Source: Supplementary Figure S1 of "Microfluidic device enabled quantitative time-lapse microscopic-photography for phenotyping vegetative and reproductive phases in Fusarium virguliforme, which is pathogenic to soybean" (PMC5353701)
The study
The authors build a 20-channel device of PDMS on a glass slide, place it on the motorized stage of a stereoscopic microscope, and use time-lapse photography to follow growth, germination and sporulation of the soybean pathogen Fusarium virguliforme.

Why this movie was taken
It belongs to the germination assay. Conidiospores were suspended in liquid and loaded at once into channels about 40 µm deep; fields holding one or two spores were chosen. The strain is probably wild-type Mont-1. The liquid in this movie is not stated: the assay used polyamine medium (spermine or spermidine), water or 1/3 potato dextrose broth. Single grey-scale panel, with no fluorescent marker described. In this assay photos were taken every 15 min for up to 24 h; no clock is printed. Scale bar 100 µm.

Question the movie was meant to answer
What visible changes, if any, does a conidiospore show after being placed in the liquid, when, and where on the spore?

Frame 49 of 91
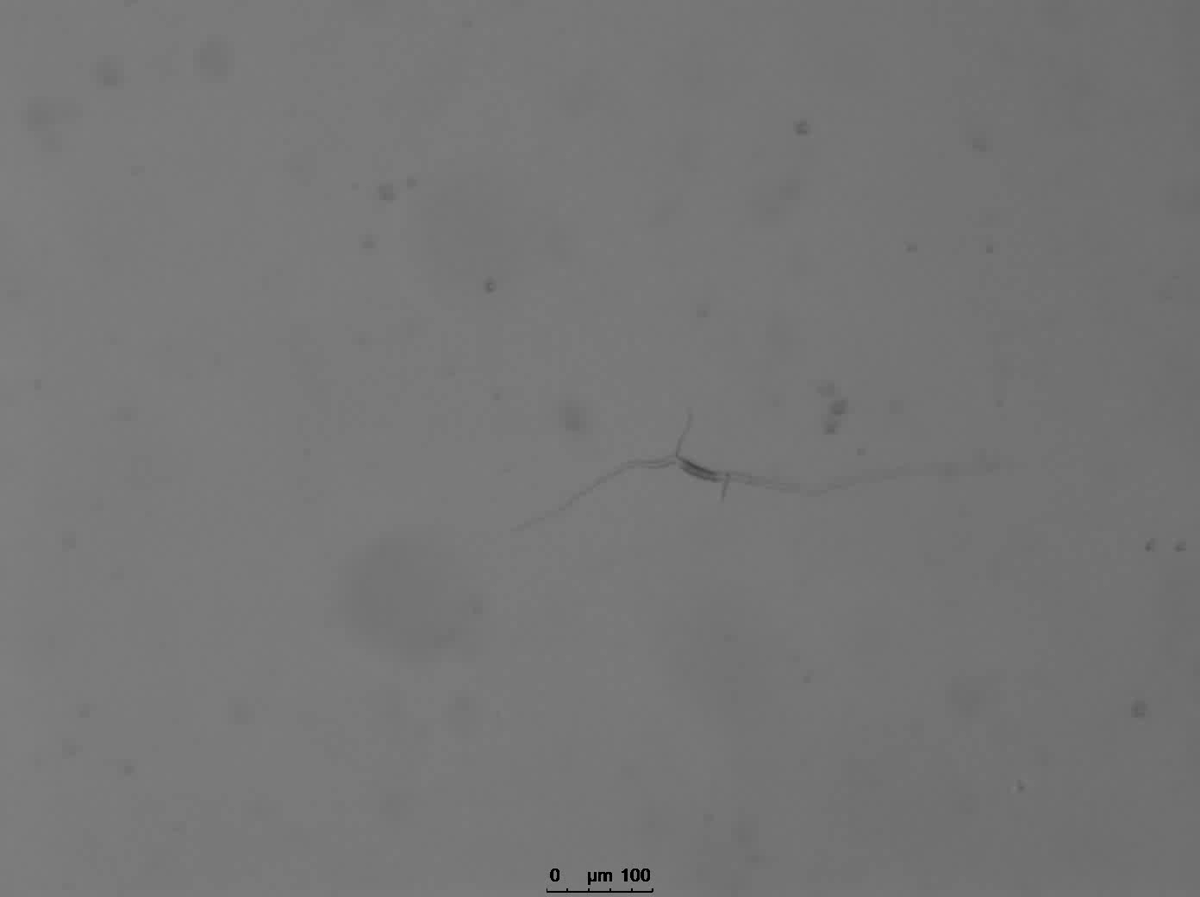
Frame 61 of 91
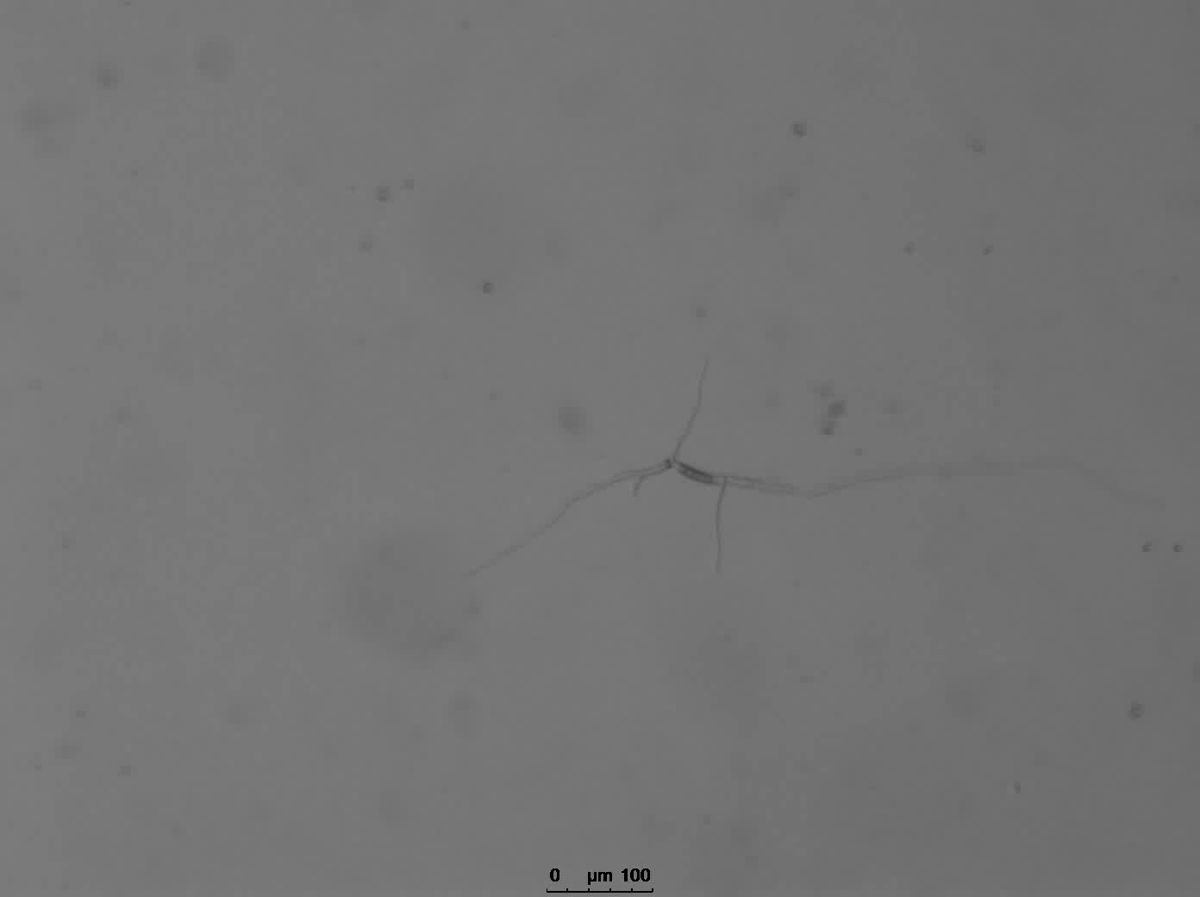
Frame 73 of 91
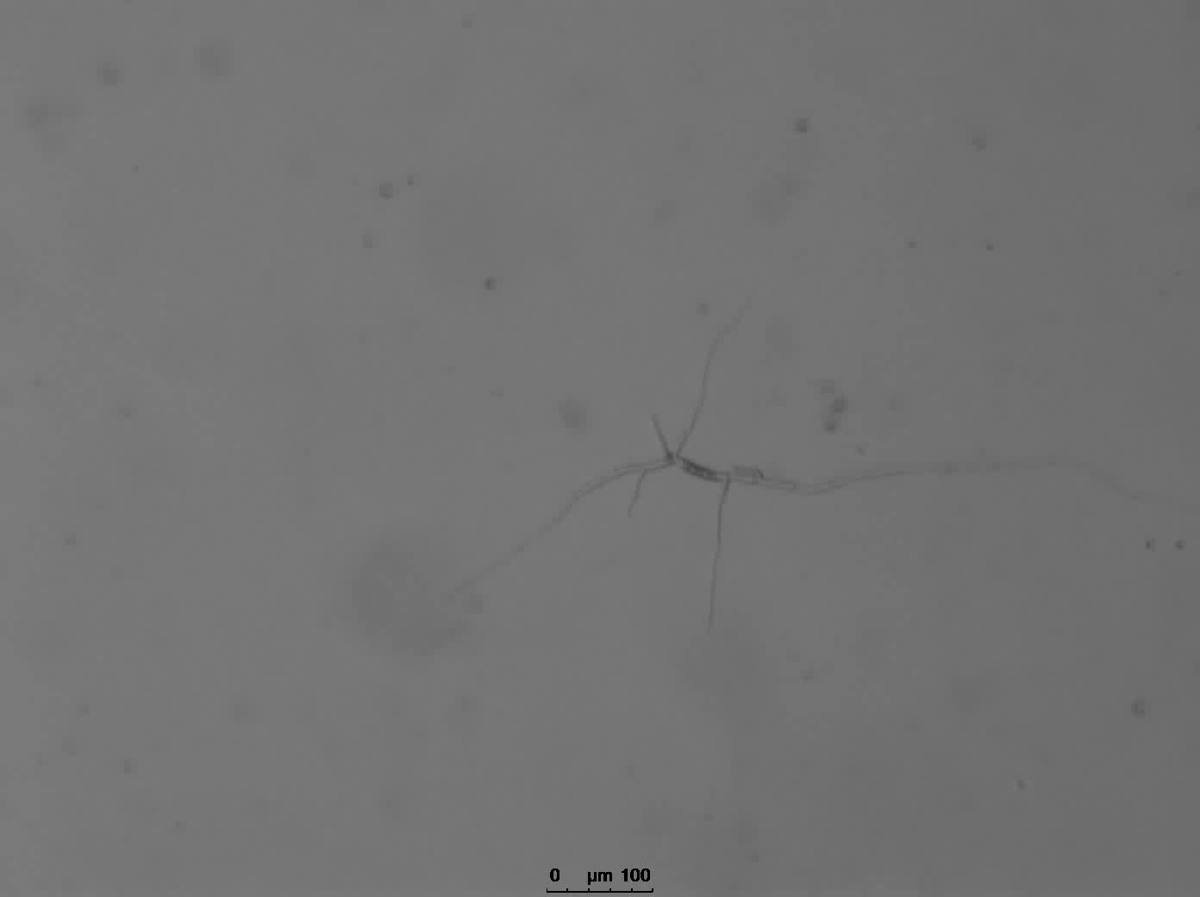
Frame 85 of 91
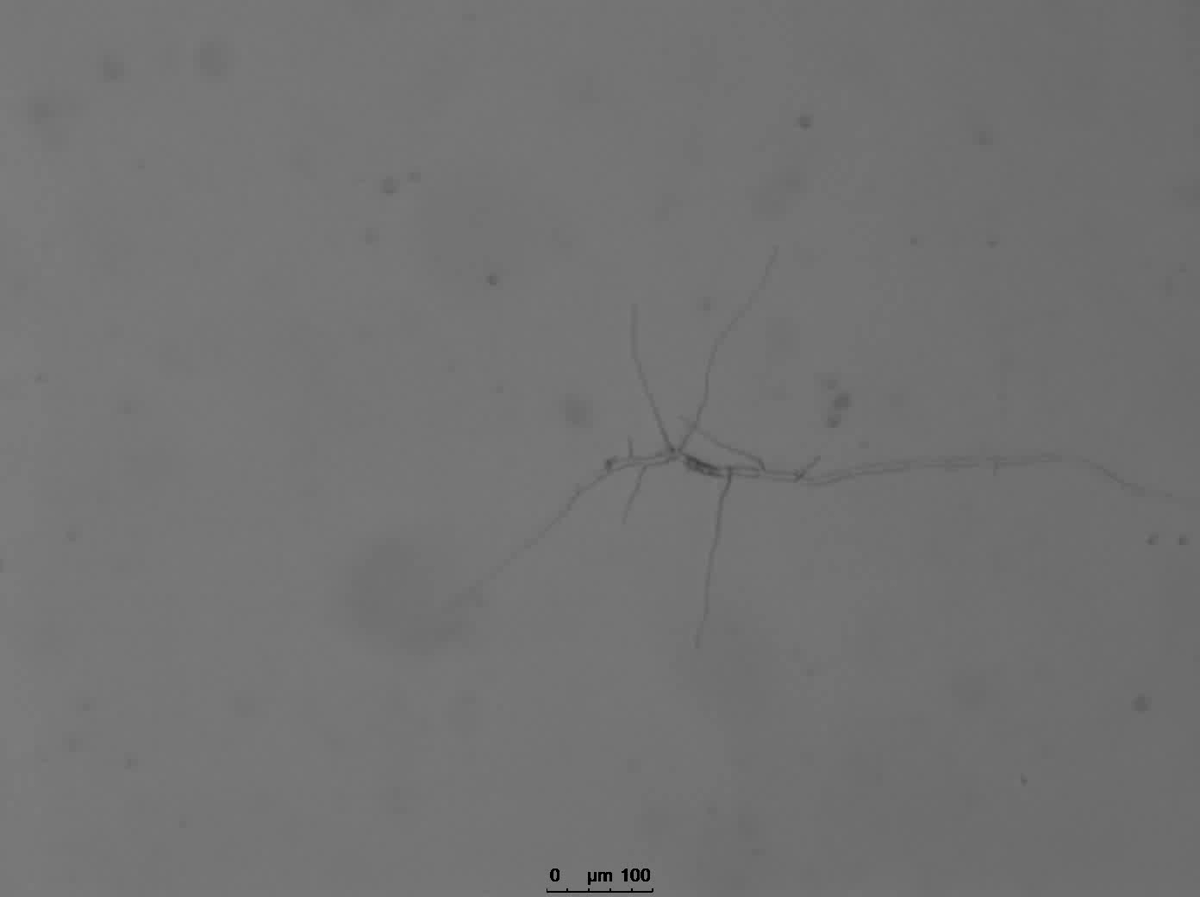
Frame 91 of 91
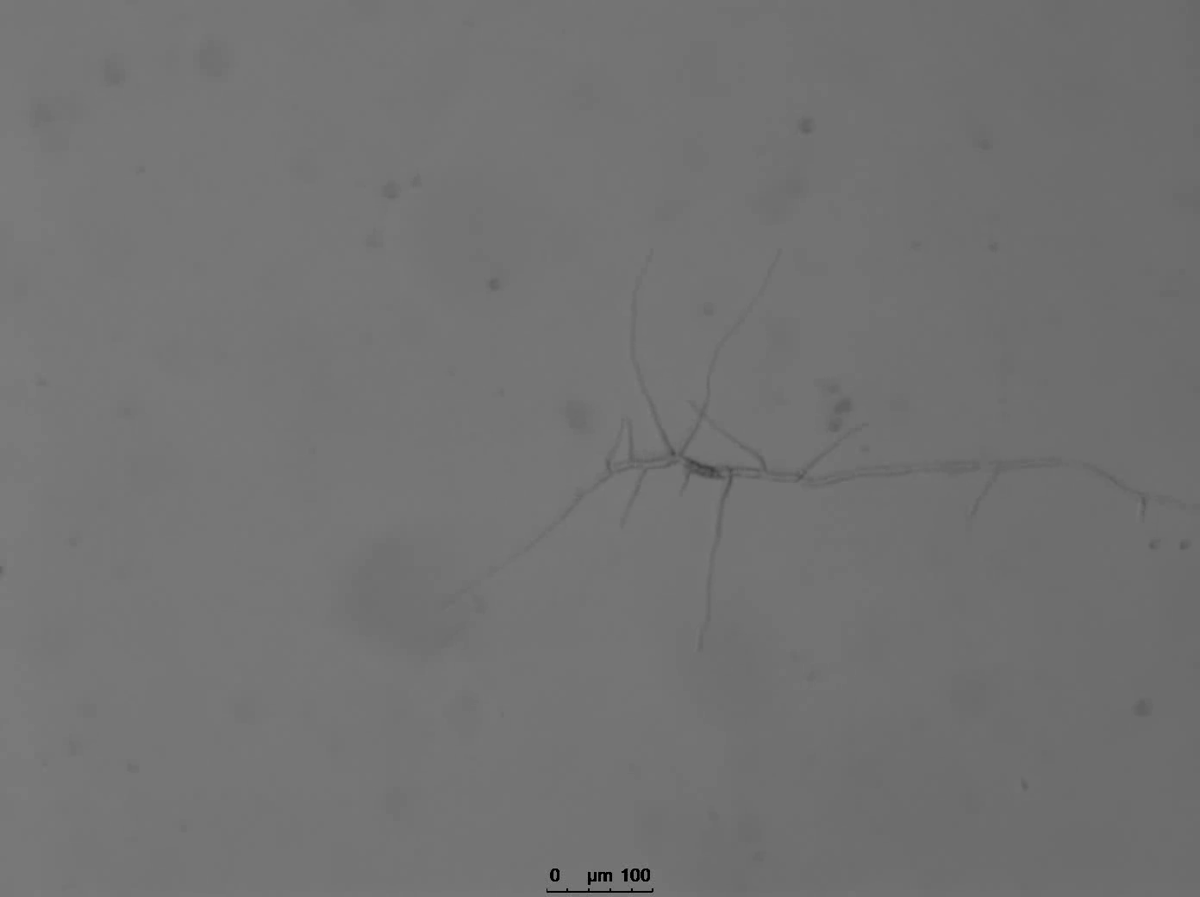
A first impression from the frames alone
A compact dark dot on the hypha precedes branches, sometimes by hours. Seen: at least four branch sites are first marked by a dense spot on an already formed hypha. The spot at the older tube's base is present by about frame 60, and its shoot is clear only at frames 67-70. The spot on the opposite tube (about frames 75-76) becomes a branch by frames 83-85, and the one on the older tube (about frame 78) is very dark at frame 83 and a bud by frame 85. Established: the channel is about 40 µm deep. Inference: a branch growing straight toward the viewer at the later 35 µm/h would cross the channel in about an hour, but two of these dots last roughly 1.5-2.5 h at 15 min per frame. So either vertical growth is slow at first, or the dot is a pre-branch structure such as a swelling, septum or packed cytoplasm. A visible sign that forecasts branch sites would be useful for phenotyping.

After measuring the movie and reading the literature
Dark dots are probably branches seen end-on
In one germinating Fusarium spore, three dark dots on the hyphae came roughly one to two hours before a visible side branch at the same place, and they are probably the young branches themselves growing towards the lens, although no depth images exist to prove it.

The tests that would settle this, a focal stack for direction and a wall or polarity marker for a precursor, cannot be run on this movie. What follows is a reading of one germling.

When this Fusarium virguliforme spore germinates in a shallow channel, its tubes later put out side branches. The first reader saw dark dots marking four branch sites in advance. Three of four hold up: the dots at the older tube's base, on the opposite tube and at the older tube's bend darken clearly, and shoots follow 4-11 frames later, about 1-2.75 h. Compression limits timing to about two frames. The fourth, far out, fails, because stains lay there before the hypha arrived. A census of dark spots found five strong sites on hyphae near the spore. Four became branches; the fifth darkened at the base of an old branch and forecast nothing.

The reader's puzzle came from using 35 µm/h, the speed of an older tip. Four of four measured sideways branches begin at only 7-16 µm/h. In a channel 35-40 µm deep, a branch growing towards the lens at that speed would hide 7-43 µm during the observed leads, almost all within the depth. Two of two sideways branches with a clean site show no dot beforehand. Two of three shoots leaving dots are already fast, 23 and 27 µm/h, as if their slow phase had been hidden.

Several measurements speak against this or weaken it. The third shoot is slow (12 µm/h) if counted from its first oblique sign. One sideways branch, L1, never speeds up, and only S2 shows slow then fast. Of two outlying branches, one looks fast at once and the other is slow. Lengths are projected, so tilt could mimic slowness. A vertical branch at full speed is disfavoured rather than excluded.

I conclude that these three dots are probably (about 70%) branches seen end-on. The dots and later shoots are seen; direction and cause are inferred. A septum or other precursor remains possible, since all three first look like a bar across the tube.

The source paper does not discuss branch sites in the text or in any of its five main figures; its other movie is too coarse. Slow-then-fast young branches are known in Neurospora (PMC12387980), and projection errors from growth in depth in Postia (PMC5014427). What is left as new is one small description.

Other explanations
1. Swelling, packed cytoplasm or polarity patch before outgrowth (about 15%). For: 3 of 3 dots precede a visible shoot. Against: 2 of 2 clean sideways sites (L1, M) show no dot; known polarity structures would hardly resolve at 0.95 µm/px (inference). Needs a marker; cannot be run.
2. Septum beside the branch (about 10% as the dot). For: 3 of 3 dots first look like a bar across the tube (A f54-58, B2 f75, C f78), and a faint bar is seen near S2 too. Against: dots keep darkening and become compact; compression squares off small marks. Needs a wall stain; cannot be run.
3. Debris, focus or codec effect (about 5% for A, B2, C). Against: fixed on the hypha, onset not confined to refresh frames, and four control points on hyphae change by about 6 units or less. For the far-tube site, pre-existing stains are the best explanation.
4. Vertical branch at about 26 µm/h from the start: disfavoured, not excluded. Seven frames would need about 45 µm, more than the depth, but five frames (within timing error) only 33 µm, and B2's short lead allows it.

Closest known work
Nearest, opened by passages: PMC12387980, Neurospora crassa. Young lateral branches grow slowly with an apical cap (2.23 µm/min), then about five times faster with a collar (12.0 µm/min; n = 17). Same: slow then fast. Differs: species, far higher speeds, fluorescence, no end-on dots.
Opened by passages: PMC5014427, Postia placenta, confocal: states that growth in depth makes projected branch lengths and angles wrong. Same: the geometric cause. Differs: no timing of dots or branch birth.
Opened by passages: PMC10213032, Podospora lateral branching; no dot precursor in the passages read.
Abstracts only: PMC6613077, PMC8480888.
Source PMC5353701, opened: does not address it.
Left as new: only a description of such dots and their lead times in one F. virguliforme germling.

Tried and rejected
Ridge tracing failed for branch U and older S2; S2 used only at f40-55. Automatic tip tracking failed for one far branch, so its speed is by eye. B1 speed not measured: its path shifts sideways. First crops in a check missed the dots; redone in a check.
Withdrawn from my first version: that outlying branches in general start fast (one does not); that all three shoots leave fast (2 of 3); that C moves about 6 µm before its shoot leaves (once compact, 479 to 476 px by f84, about 3 µm; the earlier point may be the tube edge); that mature-speed vertical growth is rejected (only disfavoured).
Refreshes, repeated frames, jitter and lamp fading blur timing but do not make dots A, B2 or C. Literature searches in checks found no direct match in the abstracts returned.

